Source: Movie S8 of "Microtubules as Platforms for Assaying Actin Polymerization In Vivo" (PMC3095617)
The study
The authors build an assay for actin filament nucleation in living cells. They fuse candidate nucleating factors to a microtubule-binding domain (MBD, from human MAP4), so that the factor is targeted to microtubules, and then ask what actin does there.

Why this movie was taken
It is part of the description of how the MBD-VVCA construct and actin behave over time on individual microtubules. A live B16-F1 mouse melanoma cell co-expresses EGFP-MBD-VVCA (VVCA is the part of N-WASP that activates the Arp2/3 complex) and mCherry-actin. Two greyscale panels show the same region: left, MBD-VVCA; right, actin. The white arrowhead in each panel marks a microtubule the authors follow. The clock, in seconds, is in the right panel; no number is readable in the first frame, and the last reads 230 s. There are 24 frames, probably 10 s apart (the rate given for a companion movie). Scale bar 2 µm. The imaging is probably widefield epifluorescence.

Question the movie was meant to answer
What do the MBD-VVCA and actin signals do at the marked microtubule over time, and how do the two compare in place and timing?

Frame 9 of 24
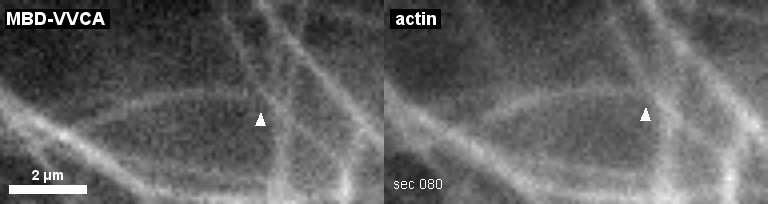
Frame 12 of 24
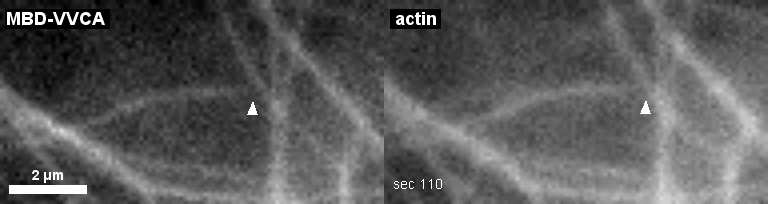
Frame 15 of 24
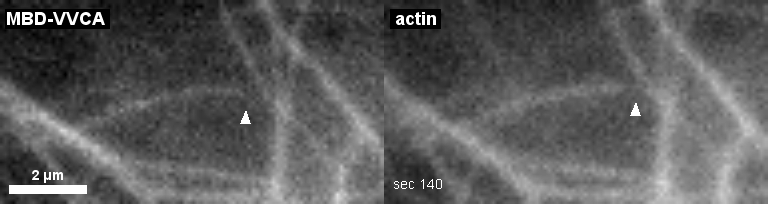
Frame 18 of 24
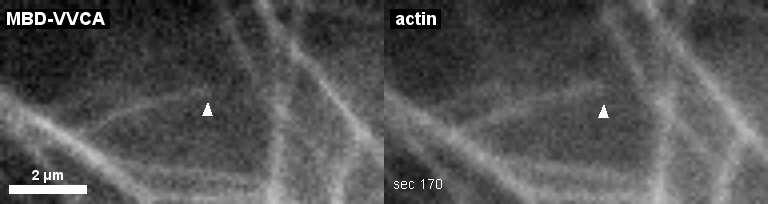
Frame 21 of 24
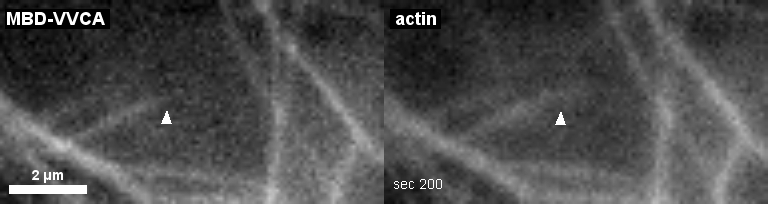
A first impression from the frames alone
A thin actin-coated track fades, then returns at a steeper angle: a pivoting microtubule, or a new one being coated. Frames: up to about 30 s the thin track runs shallowly, roughly 25-30 degrees below horizontal, and is clear in actin. It fades by 70 s and is only hinted at around 80-100 s. A thin oblique actin track is visible again at 160-170 s and recurs at 190 and 210-220 s, now roughly 45-50 degrees below horizontal and meeting the lower arm farther down. The notes treated its return at 80 s as short-lived and did not follow the later return. Inference: either one microtubule pivots about its contact with the steep track while moving in and out of focus, or the first was lost and another grew along a new path. The second case would make this the only candidate in the movie for a coat being assembled, which the marked microtubule cannot show. A faint MBD-VVCA line seems present here around 140-160 s, perhaps before the actin is distinct, but it is too weak to claim an order.

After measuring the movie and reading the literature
One coated microtubule tilts without disappearing
A thin actin-coated microtubule that seemed to vanish and come back at a new angle can be detected in all 24 frames of this one movie, and it becomes steeper by about 16 degrees while nearby filaments also shift.

Two tests that would settle identity and cause cannot be run on this movie: a mark on the filament itself, and faster imaging with a tubulin or tip marker. What follows concerns one track in one cell.

The first reader saw a thin actin-coated track fade by 70 s and return steeper after 160 s, and proposed either a pivoting microtubule or a replacement being newly coated. The second would have mattered because it might show whether the nucleator arrives before actin.

The steepening is real. Unconstrained line fits on three-frame means give about 34 degrees below horizontal early, 37-40 in the middle and 48-51 late, with the two channels in close agreement. The right end descends about 0.7 µm. The left end holds until about frame 19 and then also descends, so this is not a clean pivot.

The disappearance is not real. The summed line beats its mirror-image null in 22 of 22 windows. When each frame is left out and tested on the path predicted by its neighbours, the line is found in 24 of 24 frames. Single channels are weaker: 22 of 24 for MBD-VVCA and 20 of 24 for actin, with actin failing at frames 5, 6, 19 and 24. So actin is briefly dim, but MBD-VVCA passes at frames 5, 6 and 19. Loss of visibility to the eye may come from the bright early haze and the falling late brightness; that cause is inferred.

The surroundings also shift by about 0.4 µm. The raw correlations with the line are high, but removing the common trend leaves a mixed picture, from 0.22 to 0.68 in size for angle and right end, and none between the left end and the arm. Shared slow drift is seen; mechanical coupling, and any force behind it, is untested.

The simplest account is one existing coated microtubule being displaced. A replacement is unlikely, since no frame lacks a line, no tip is seen, and regrowth at the published mean rate should take about three frames (rate; inference). The faster change near frames 14-16 keeps a small chance open.

There is no sign that MBD-VVCA precedes actin; both channels change angle in the same windows. Coating of growing tips is shown directly by the authors in S7 and Figure 4A.

One track in S7 tilts from 22 to 40 degrees; S1 was too coarse and S3 was judged only by eye. Figure S4 crops this line out, and the passages read do not mention it. Reorientation of existing microtubules in living cells is known, for example PMC4790857. This is an ordinary event in an unusual preparation and scores low.

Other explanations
(1) First microtubule lost, second grown and newly coated: about 6%. For: fast steepening near f14-16 and dim actin at f5-6 and f19. Against: no frame without a line when the channels are summed (0 of 24); no tip seen; angles of 37-40 deg are held through about f8-15; at the paper's mean growth of about 2.2 µm/min, about 0.37 µm per frame, regrowing about 1.2 µm needs about 3 frames (inference). (2) Two close coated tracks exchanging brightness: about 5%. Signal passes through an intermediate path between the early and late ones, favouring one moving line, but tracks closer than the blur cannot be separated. (3) Noise or processing: about 1%; mirror, parallel-offset and two-channel tests are against it. (4) Whole-panel drift: not sufficient, since the angle changes and neighbours move in different directions.

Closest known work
PMC4790857 (opened in part): microtubules in living LLC-PK1 cells bend and segments change direction around transient pinning points, mainly through dynein. Same: existing interior microtubules are displaced and reoriented over tens of seconds. Differs: uncoated GFP-tubulin microtubules, photobleached marks, force tested by inhibition. PMC3095617 (source, opened): same cells and construct; growth and shrinkage, not tilting in the passages read. PMC11697242 (not opened, abstract): microtubules bend and buckle in cells under non-thermal forces. Left as new: only that a VVCA/actin-coated microtubule can do the same, seen in one track here and one in S7.

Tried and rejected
Smooth-path fit forces continuity, so unconstrained windows and the held-out test were used instead. Single-frame, one-channel fits are unreliable late. Whole-panel registration was contaminated by labels and arrowheads, replaced by an arrow-free area giving an actin offset of about -2 px vertically and 1 px horizontally. Raw correlations with neighbours were first taken as support; detrending weakened them, and the coupling claim was narrowed. Channel delay not measured: the line is present from frame 1, so there is no onset. Not runnable here: tubulin or EB marking, fiducial marks, 1-2 s sampling, raw data.

